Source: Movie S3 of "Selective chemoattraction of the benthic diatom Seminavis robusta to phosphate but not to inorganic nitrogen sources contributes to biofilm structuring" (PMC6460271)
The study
The authors starve this gliding, single-celled diatom of silicate, phosphate or nitrogen, then film how the cells behave near small aluminium oxide beads loaded with a nutrient, or near control beads prepared with water.

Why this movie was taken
It is one of the bead assays for nitrogen. Cells of strain PONTON36 (about 24 µm long) were kept in nitrogen-free medium for 12 days, then given beads carrying about 0.54 nmol nitrogen each. The printed label says only "dN-loaded bead" (dN, dissolved nitrogen). File order points to nitrate, but the companion ammonium movie cannot be fully excluded. Single greyscale panel; no fluorescent marker is described and the imaging mode is not stated. The bead is in the middle of the field; the smaller bright clumps are not identified. Clock in min:s, 00:00 to 60:00, 361 frames, so about 10 s per frame. Scale bar 100 µm.

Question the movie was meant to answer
How do nitrogen-starved cells move and distribute themselves around a nitrogen-loaded bead over one hour?

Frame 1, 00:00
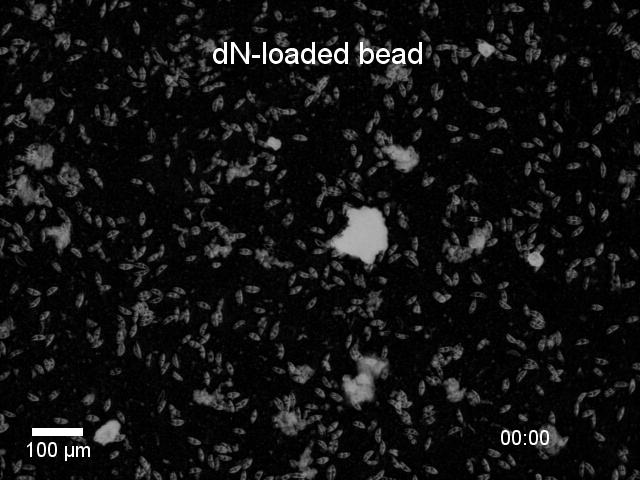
The cells here are *Seminavis robusta*, spindle-shaped pennate diatoms enclosed in two silica valves. In raphid diatoms, gliding is thought to come from actin and myosin pulling on adhesive mucilage secreted through the raphe, a slit in the valve. A cell therefore needs contact with a surface and typically shuttles back and forth along its long axis, steering by changing how often it reverses and turns.

Twelve days without nitrogen should have limited protein and pigment synthesis and probably slowed or halted division, though none of this can be read directly here. The central bead, roughly 110 µm across, is the intended nitrogen source. Small ions diffuse 100 µm within seconds, so a gradient could reach nearby cells quickly, while the bead's limited load may make it fade. The experiment asks whether starved cells sense that gradient and bias or speed their gliding.

At the start, the population lies dispersed across the bottom with long axes pointing in many directions. A few cells already touch or flank the bead, but they form no dense ring, and similar local groupings occur elsewhere, some beside unidentified bright clumps. This is the baseline: any attraction must appear as enrichment beyond it, and one frame cannot show who is moving.

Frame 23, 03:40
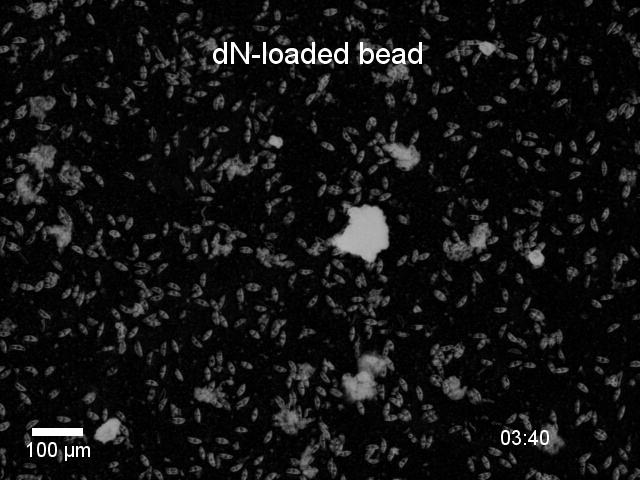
Twelve days without nitrogen has not stopped these diatoms from gliding, but at this stage most of them rest. Over any one minute about two thirds keep their place, including several isolated cells southwest of the bead, while a minority change position and heading. The raphe motor, and the ATP and mucilage it is thought to need, must still be available to those that glide. The still cells may be pausing, stuck or less active.

The movement has not gathered cells around the bead. Some leave its right flank while others occupy the area below and to the left, so local exchange continues without a ring forming. At even 1 µm/s, a straight run would cover about 220 µm in this time, so strong, persistent homing by nearby cells should have begun to show. The pattern fits largely undirected wandering, but a weak bias or a delayed response remains possible. Without the control bead, it cannot be said whether nitrogen has changed their speed.

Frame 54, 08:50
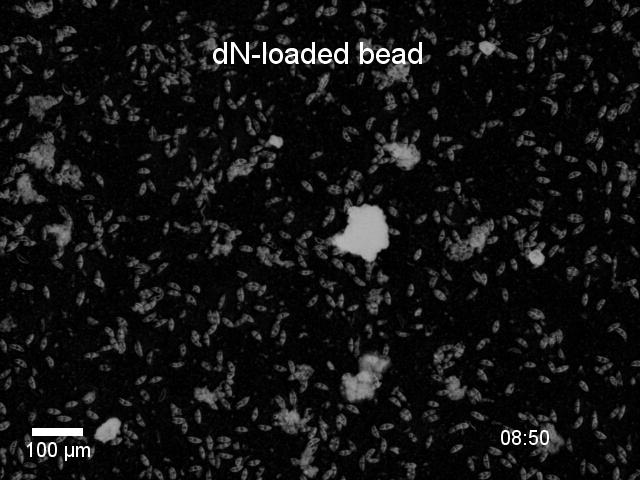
Five more minutes beside the bead have not turned the diatoms' wandering into visible homing. The bead's edge still carries only scattered cells, and those just below and to its left come and go without a lasting gain, so arrivals are balanced by departures. More of the population is now on the move, but well over half the cells still keep their place over a minute, near the bead and far from it alike.

At least some of the still cells southwest of the bead are pausing rather than stuck. Of two neighbours, one held its place until about 08:00 and had left by 08:50, while the other remains. Raphid diatoms elsewhere alternate runs with stops, and starvation could lengthen the stops, though nothing here tests that.

Cells also stay grouped away from the bead: a compact group persists farther southwest, and the cells radiating from a small bright particle up and to the right have largely kept their places since the start. Contact and sticky mucilage probably explain this without nitrogen sensing. A late or weak response remains possible.

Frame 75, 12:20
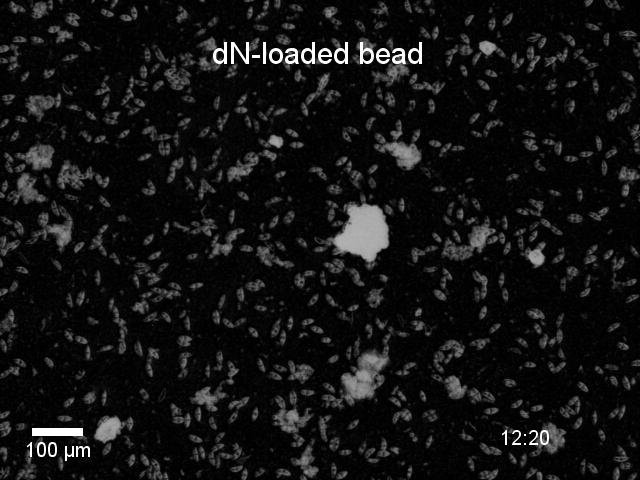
The diatoms keep exchanging places rather than accumulating at the bead. Its edge still holds only a few cells at 12:20: those at its left tip have largely gone, while loose groups sit just above and below-left. Twelve minutes should be ample for a diffusing nitrogen signal to reach these neighbours, so strong, rapid attraction now looks unlikely, though a small bias would need tracking and a control bead to detect.

The population as a whole has become more mobile: about half the cells now shift within a minute. Others hold on. Several of the cells radiating from the small bright particle up and to the right keep their contact through 12:20 while a few visitors join and leave beside them. Southwest of the bead, a short chain keeps its place while a cluster forms at its upper end around 11:40 and disperses by 12:20. Motile cells probably meet settled cells, pause and glide on, perhaps held briefly by mucilage.

One thin, hollow outline in that area never moves. It is probably an empty frustule, so not every stationary shape is a resting live cell.

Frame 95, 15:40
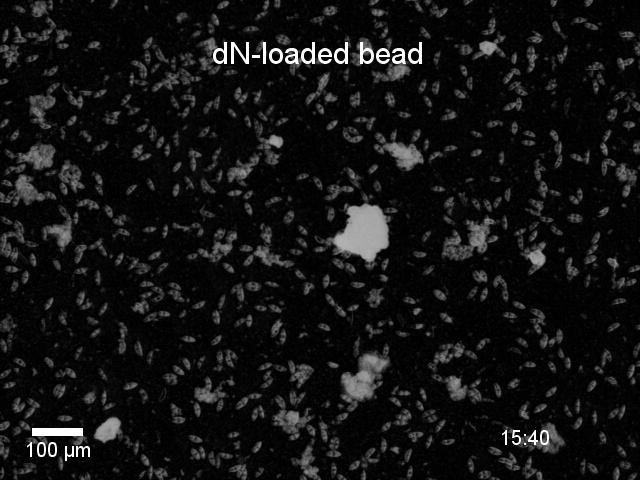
The diatoms still visit the bead without staying. Several bunch beside its left tip around 14:00, but by 15:40 that margin is nearly clear, apart from a thin outline that holds its place and may be another empty frustule. The loose group above the bead has also rearranged rather than closed into a ring. If nitrogen were making cells stop on contact, arrivals should pile up even with random approach, so strong trapping at the bead now looks as unlikely as strong attraction.

Clumps to the left of the bead show similar turnover. One becomes a compact rosette at 13:30–14:00 and then loosens, while a chain of cells reaching from its neighbour toward the bead at 14:30 is shorter by 15:40. Collision and brief adhesion probably suffice.

Southwest of the bead, one broad cell or close pair has kept its place and orientation since the first frame while neighbours glide past, so settled shapes can stay for over fifteen minutes beside active ones. It may be resting, firmly attached or dead. Whether nitrogen alters such stops needs tracking and the control.

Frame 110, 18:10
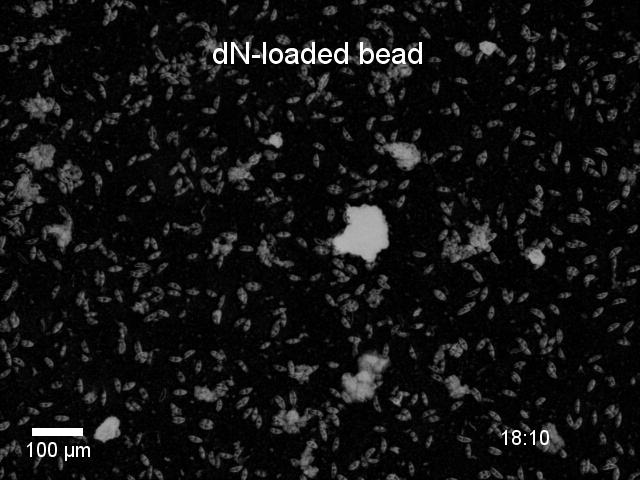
The diatoms have become briefly denser just below the bead: from about 17:00 roughly three more cells lie between its lower edge and the small clump beneath it than at 15:40, and most of that gain is gone again by 18:10. The cells that remain stand off from the bead, pointing in mixed directions, so they are not converging and docking. A bias acting over tens of micrometres could produce this, but so could chance drift, since an earlier group below-left thinned out again.

The other sides argue for caution. The group above the bead rearranges without closing onto it, and the right flank stays sparse, although two cells there hold their places throughout. A nitrogen gradient spreading evenly should enrich all sides, unless flow or uneven cell supply skews it.

Cells have also left the small bright particle up and to the left, so many contacts there remain brief. Persistence and spread around the bead would strengthen the case for a delayed response.

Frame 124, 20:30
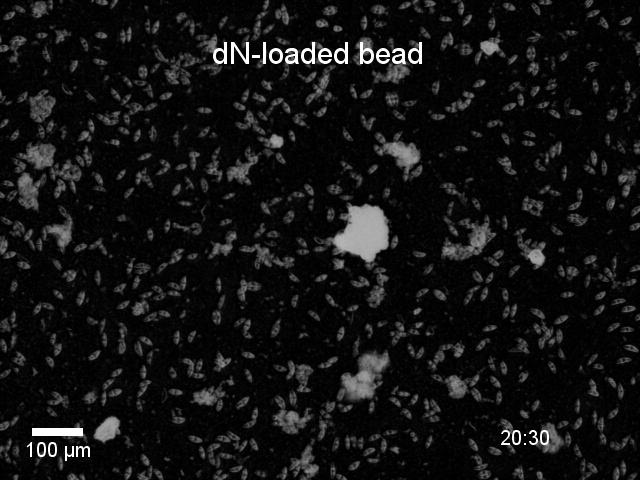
The diatoms that had gathered below the bead are dispersing, which weakens the case for a delayed nitrogen response. That group stayed fairly dense until about 19:20, then narrowed to a short column between the bead's lower tip and the clump beneath it, and by 20:30 only a few cells remain. The group above the bead has thinned too, so enrichment has neither persisted nor spread. These cells probably wandered in and out together by chance, although a fading nitrogen pulse could also let a weak attraction lapse.

While their neighbours leave, one cell just above the bead and the one off its right flank keep their place and orientation throughout. The right-hand cell has now held still for nearly five minutes, and both may be resting, stuck or dead. They stand clear of the bead, and similar still cells occur elsewhere, so their stillness is not evidence that nitrogen stops gliding. The empty zone around the bead could suggest avoidance, but it is too brief to separate from random turnover without tracking.

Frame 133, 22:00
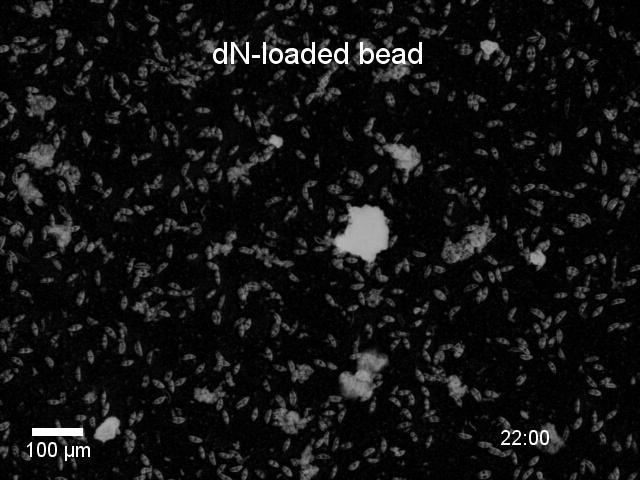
The diatoms are partly refilling the space below the bead. By 22:00 several lie below it and to its lower right, where few remained at 20:30. They point in mixed directions and most stand off the surface, and the right flank stays sparse, so this is neither avoidance nor homing. Repeated filling and emptying on one side fits wandering cells better than a steady nitrogen response.

The turnover looks the same far from the bead. To the upper left, a loose band of cells breaks up by about 21:20, and a short stack that forms near it at 21:00 soon comes apart. A small tight cluster beside them, probably two cells, keeps its place throughout, as does a stacked group farther down. Moving and settled cells therefore share the same surroundings, so pausing or adhesion probably varies between cells rather than with distance from the bead.

The still cell off the bead's right flank has now held position for over six minutes.

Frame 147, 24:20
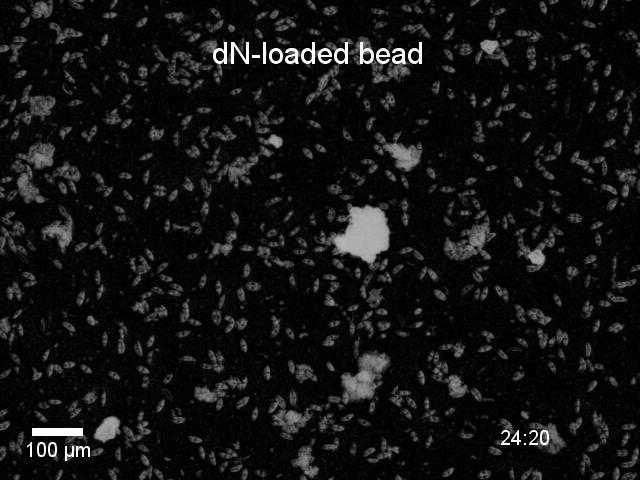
The diatoms still turn over around the bead, and their spread remains lopsided. Over these two minutes cells lie below and below-left of it, some close to its lower edge at 24:20, while the zone above has thinned. Their mixed headings argue against convergence. This side has filled and emptied before, so chance drift remains the simplest reading. A weak bias is possible only if something, such as flow, skews the nutrient cue.

Off the right flank, the settled cell is touched by visitors and, between about 23:20 and 23:50, swings to a new angle without leaving its spot. It was probably pushed, or pivoted on one attached end as raphid diatoms do elsewhere (PMC11962607), so it is held rather than cemented.

Above-left of the bead, the chain linking the small bright particle to its neighbouring clump remains, while more cells now crowd the clump. Farther left, the stacked group persists as passers-by come and go, and a curved, hollow outline also stays put, probably empty frustule material.

The clump right of the bead keeps its crescent form. A cell lying across its hollow side at 22:00 has gone by 24:20, so only its living margin changes.

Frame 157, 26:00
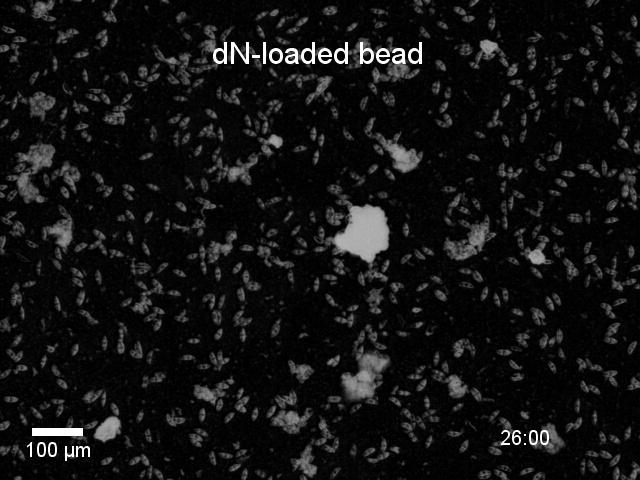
The starved diatoms keep swapping places around the bead without accumulating. A few line its upper-left edge and others lie below in mixed directions, while the right flank stays sparse. There, two visitors lie end to end at 24:20; one has gone by 25:30 and the other creeps slowly down the flank, covering less than a body length by 26:00. The settled cell farther out, which turned earlier, keeps its spot and its new angle, so gliders and a resident share this side.

The clump right of the bead keeps its crescent outline as cells gather loosely above it. Around the particle farther right, which carries no known nitrogen source, some cells come and go while a pair close beside it holds on. Chance meetings and adhesion probably explain this.

Above-left of the bead, cells have left the clump they crowded at 24:20, and some are again beside the small bright particle, so that crowding was transient. A slight bias toward nitrogen still cannot be excluded without tracking and the control.

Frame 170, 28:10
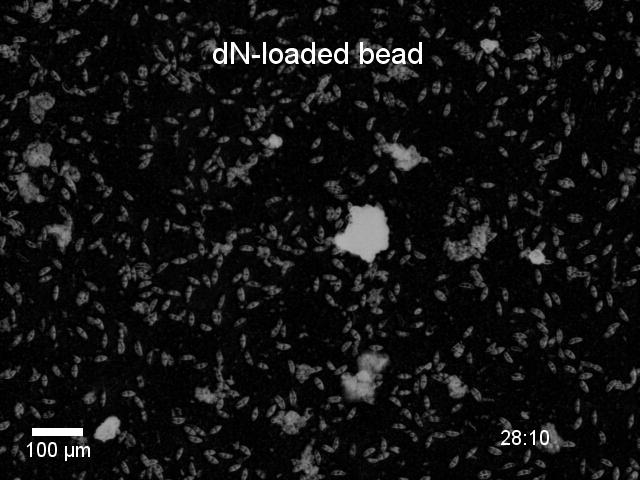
The starved diatoms continue to gather briefly and move on, with no lasting build-up at the bead, but the population has begun to quieten: more than half the cells now keep their place over a minute. A few still flank the bead's upper-left edge and a loose, mixed-heading group remains below. Off the right flank, the creeping cell glides about a body length farther down and stops by about 27:00 beside the long-settled cell, where it stays.

Left of the bead, a compact rosette loosens within about 20 s, leaving a close pair or stack on the same spot through 28:10. Farther down, the striped stack also stays put, and visitors bunch beside it at the end. Settled cells, possibly with empty frustules, probably act as obstacles or sticky anchors where gliders pause. Another bunch, visible near the top at 27:50, has opened by 28:10, so some contacts last well under a minute.

Ordinary encounters therefore explain the clustering without nitrogen attraction, though a small bias could remain hidden.

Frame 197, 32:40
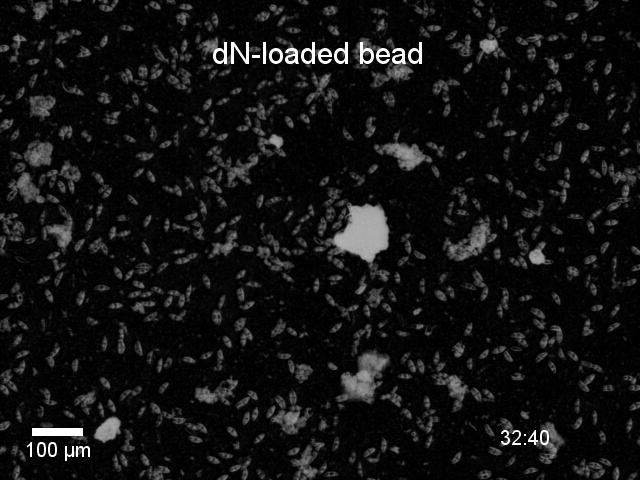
The starved diatoms are settling. About three fifths now keep their place over a minute, against under half some ten minutes ago, and the slowdown is much the same near the bead and far from it. Beside the bead the gain is small and one-sided: by 32:40 about four cells lie close together in the notch of its upper-left edge, where there was usually only one before 25:00, and several have stopped there. The space above stays sparse, the right flank holds only a few and the group below remains loose. A half-hour nitrogen response should probably be broader, so chance stops beside an obstacle remain the simpler reading unless this patch persists and spreads.

The striped stack farther southwest supports the anchor idea. Its visitors thin by 29:40 and are mostly gone by 30:20, some probably joining the loose arc of cells nearby, while the stack itself stays put. Cells likewise pack between the small bright particle above-left and its neighbouring clump at 29:40. Weak mucilage contact would fit.

The clump right of the bead keeps its crescent outline, with little sign of rearrangement.

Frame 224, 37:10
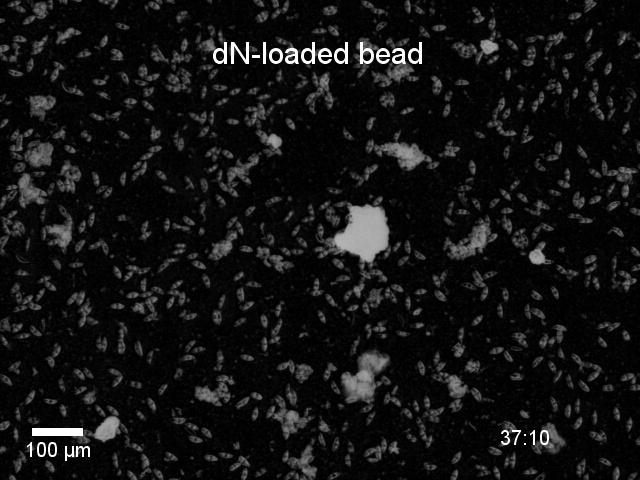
The starved diatoms keep settling without building a ring around the bead. Only about a fifth are now gliding appreciably at any moment. The patch in the bead's upper-left notch holds: by 37:10 about half a dozen cells lie there, and most are the same individuals in the same places for several minutes, so they have stopped rather than turned over. The space above stays sparse. A loose group of mixed headings lies a little more densely below. That side has filled and emptied before, and cells are stopping everywhere, so neither patch is more than weak evidence for a delayed nitrogen response.

Southwest of the bead, cells build a cluster on open bottom. A compact knot appears by about 34:10, gathers more cells by 36:20 and loosens into a ragged string by 37:10. Collisions and weak mucilage contact could hold such a group for two to three minutes.

The striped stack and a broad cell or close pair nearby stay fixed throughout while neighbours glide past, so they are probably firmly attached, inactive or empty. Any bias toward nitrogen is too small to see without tracking and the control.

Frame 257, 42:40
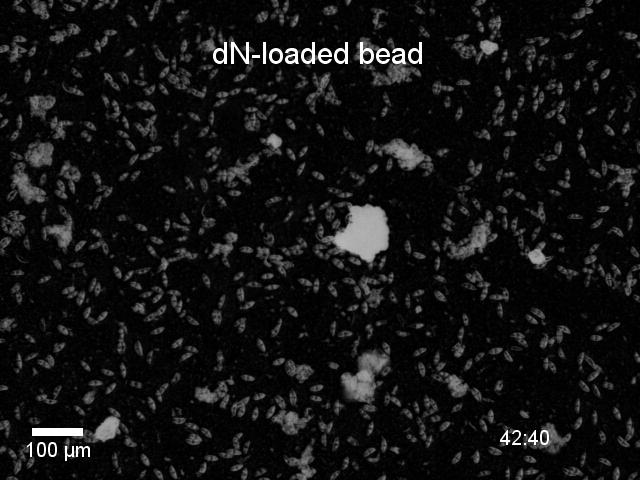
The starved diatoms pass 40 minutes mostly at rest, about two thirds keeping their place over a minute, and the gliding minority closes no ring around the bead. The loose group below it persists, with a tighter knot of cells a body length or two beneath the lower tip. Headings there remain mixed and the space above stays sparse. The handful of cells in the upper-left notch are largely the same settled individuals, and only a few lie off the right flank. One-sided groups that outlast earlier fillings while cells stop throughout the field are weak evidence for nitrogen attraction.

The cluster farther southwest lasts longer than two or three minutes: its outer cells disperse after about 39:00, but a small compact core stays through 42:40. Near the clump left of the bead, cells lie in a loose diagonal line that by 42:40 has become a kinked string, while a fan of cells just above it barely moves from 40:00. Weakly adhesive mucilage and settled cells probably create such anchors, with gliders joining and leaving; exchange within the line cannot be resolved without tracking.

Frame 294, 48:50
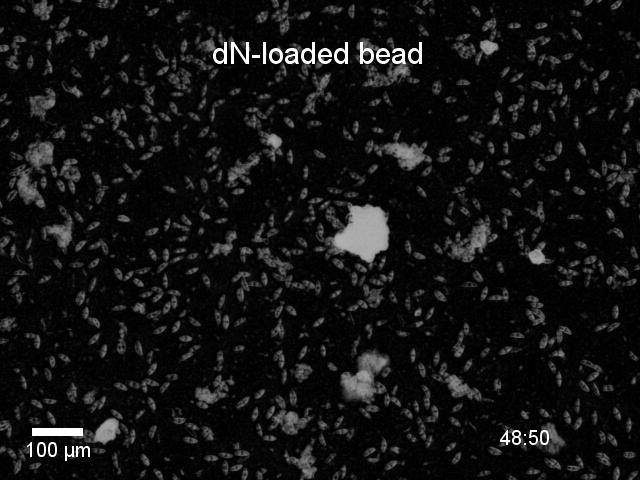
The starved diatoms continue to come to rest, about seven in ten now keeping their place over a minute, without massing around the bead. The loose group below it neither thins nor grows: most of its cells, including the small knot under the lower tip, hold the same places by 48:50. The upper-left notch likewise keeps its settled cells and gains one or two visitors from about 45:40, but the right flank stays sparse. Since cells stop at a similar rate far from the bead, stopping where they happen to be, or beside an obstacle, is still more likely than attraction, though a small local bias cannot be excluded.

The kinked string left of the bead straightens into a thin line by 45:40 and loosens by 48:50. Its cells probably slide along or away from one another rather than being glued together. Meanwhile the fan above the neighbouring clump and the compact core farther southwest barely change, extending these holds to roughly nine minutes or more. Firm adhesion, inactivity or empty frustules could explain them; similar long stops far from the bead need no nitrogen cue.

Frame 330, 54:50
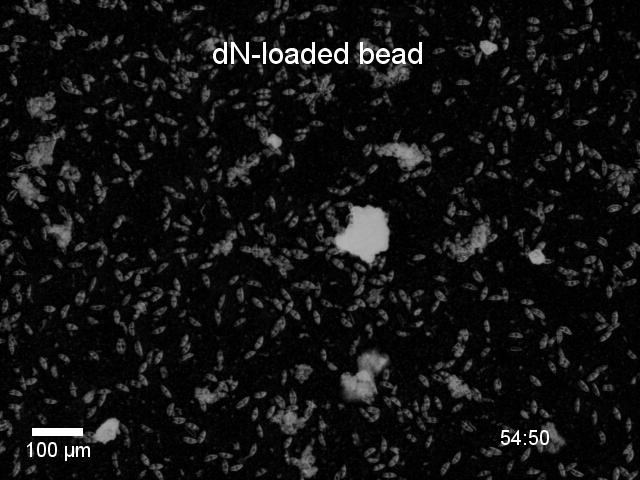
The starved diatoms are mostly settled near the end of the hour, with only about a sixth gliding appreciably at any moment, and they have not massed at the bead. The cells along its upper-left edge and those close to its lower tip largely keep the places they already held, while the right flank stays sparse, so any nitrogen attraction is too slight or local to build a ring. The knot beneath the bead persists, though similar anchored groups occur far from it.

About 300 µm above and slightly left of the bead, a ragged string of cells reorganises into a rosette by 53:50–54:50, its cells pointing outward from a common centre. They may be held near one pole by mucilage or attached to shared debris; neither needs a nutrient cue. Cells beside the clump left of the bead likewise form a chain at 49:50, bunch by 50:50 and later loosen. A thin, bent filament nearby stays fixed as cells pass, so it is probably detached girdle material or debris.

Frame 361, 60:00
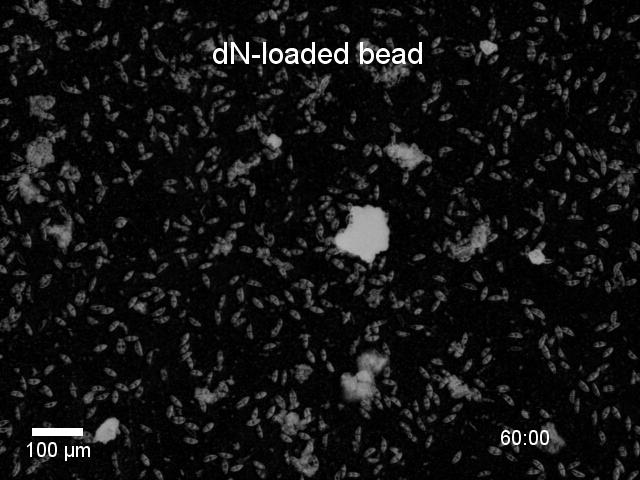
The starved diatoms finish the hour with gliding still possible but rarer than at any earlier stage: about three quarters keep their place over a minute, and no ring surrounds the bead. More than half of all cells have now stayed where they are for ten minutes or longer. Along the bead's upper-left edge, several individuals have held on for about half an hour. The share of long-settled cells beside the bead is only slightly above that far away, so a weak local response remains possible, but a sheltering notch amid general settling would also hold them. The right flank stays sparse with cells close by, giving no clear sign of attraction or repulsion on that side.

Far to the upper left, cells arch away from a clump at 55:40, and a nearly end-to-end file forms beside it at 58:20 but breaks up by 59:10. Another bunch forms to its right by 57:20 and persists, smaller, to the end. The rosette above the bead loses its radial shape and becomes a slanted bundle, so some of its cells were held reversibly, probably by mucilage. Starvation has not abolished gliding; whether nitrogen subtly biases it needs a nitrogen-starved control.

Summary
*Seminavis robusta* cells glide on surfaces, a movement thought to be driven by actin and myosin acting through mucilage secreted at the raphe. Twelve days without nitrogen has left this machinery working, but the share of cells using it changes through the hour. About two thirds keep their place over a minute in the first five minutes, under half between about 10 and 25 min, and about three quarters by the end. The rise and fall in gliding occur near the bead and far from it alike.

Around the bead, cells exchange without accumulating. Those below it rise by a few at 17:00, fall by 20:30 and stay somewhat more numerous after about 37:00. The upper-left notch goes from about one cell before 25:00 to about five from 37:10 on, mostly the same individuals settled in place. The right flank remains sparse.

Far from the bead, gliders join and leave chains, knots and rosettes, for example the radial group at 53:50–54:50 that became a slanted bundle by 60:00. Contact and weak mucilage adhesion probably explain these. By the end more than half of all cells have stayed put for ten minutes or longer; they may be resting or attached cells, and a few thin outlines are probably empty frustules.

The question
The nitrogen-starved cells formed no ring and showed no sustained convergence or clear avoidance. Within about 115 µm of the bead, density is the same at the end as at the start (about 5 cells per 10,000 µm²), with a slight dip at 10–20 min, and stays within the range found at random places in the field. In the companion movie of phosphate-starved cells around a phosphate bead, the same count doubles and cells near the bead glide faster than distant ones, so an attraction of that size would have shown. The movie therefore argues against strong attraction to, or strong trapping at, this bead within an hour, in line with its published caption of no response. It cannot exclude a weak or one-sided bias. Nitrogen release is not shown, the nitrogen form is uncertain, and the available water-bead movie used phosphate-starved cells, so a nitrogen-starved control is still missing.

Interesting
First, the whole population speeds up and then settles. In silicate-starved *S. robusta*, adding silicate lowers the share of motile cells within an hour (PMC4742965), so nitrogen spreading through the well might calm these cells. Against this, cells in the other nitrogen-bead movie rest in the middle of the hour and become more mobile at its end, and motility also falls and recovers around the water bead. I am confident of the change, unsure of its cause. Bulk nitrogen addition, with light and handling held constant, would test it.

Second, a few cells settle in the bead's upper-left notch from about 24:00–33:00 and stay to the end. This could mean shelter or a local nutrient response. I have low confidence in the cause, because long stops are nearly as common far away. Residence times at inert beads of matching shape would separate these.

Third, cells form rosettes and chains that later loosen, while some cores persist; one settled cell beside the bead swings to a new angle without leaving its spot. Settled cells or debris may serve as adhesive anchors, a possible early step in biofilm patchiness. I am confident of the reversible grouping, but only moderately of mucilage as the cause. Lectin staining, viability dyes and tracking at different densities would test it.

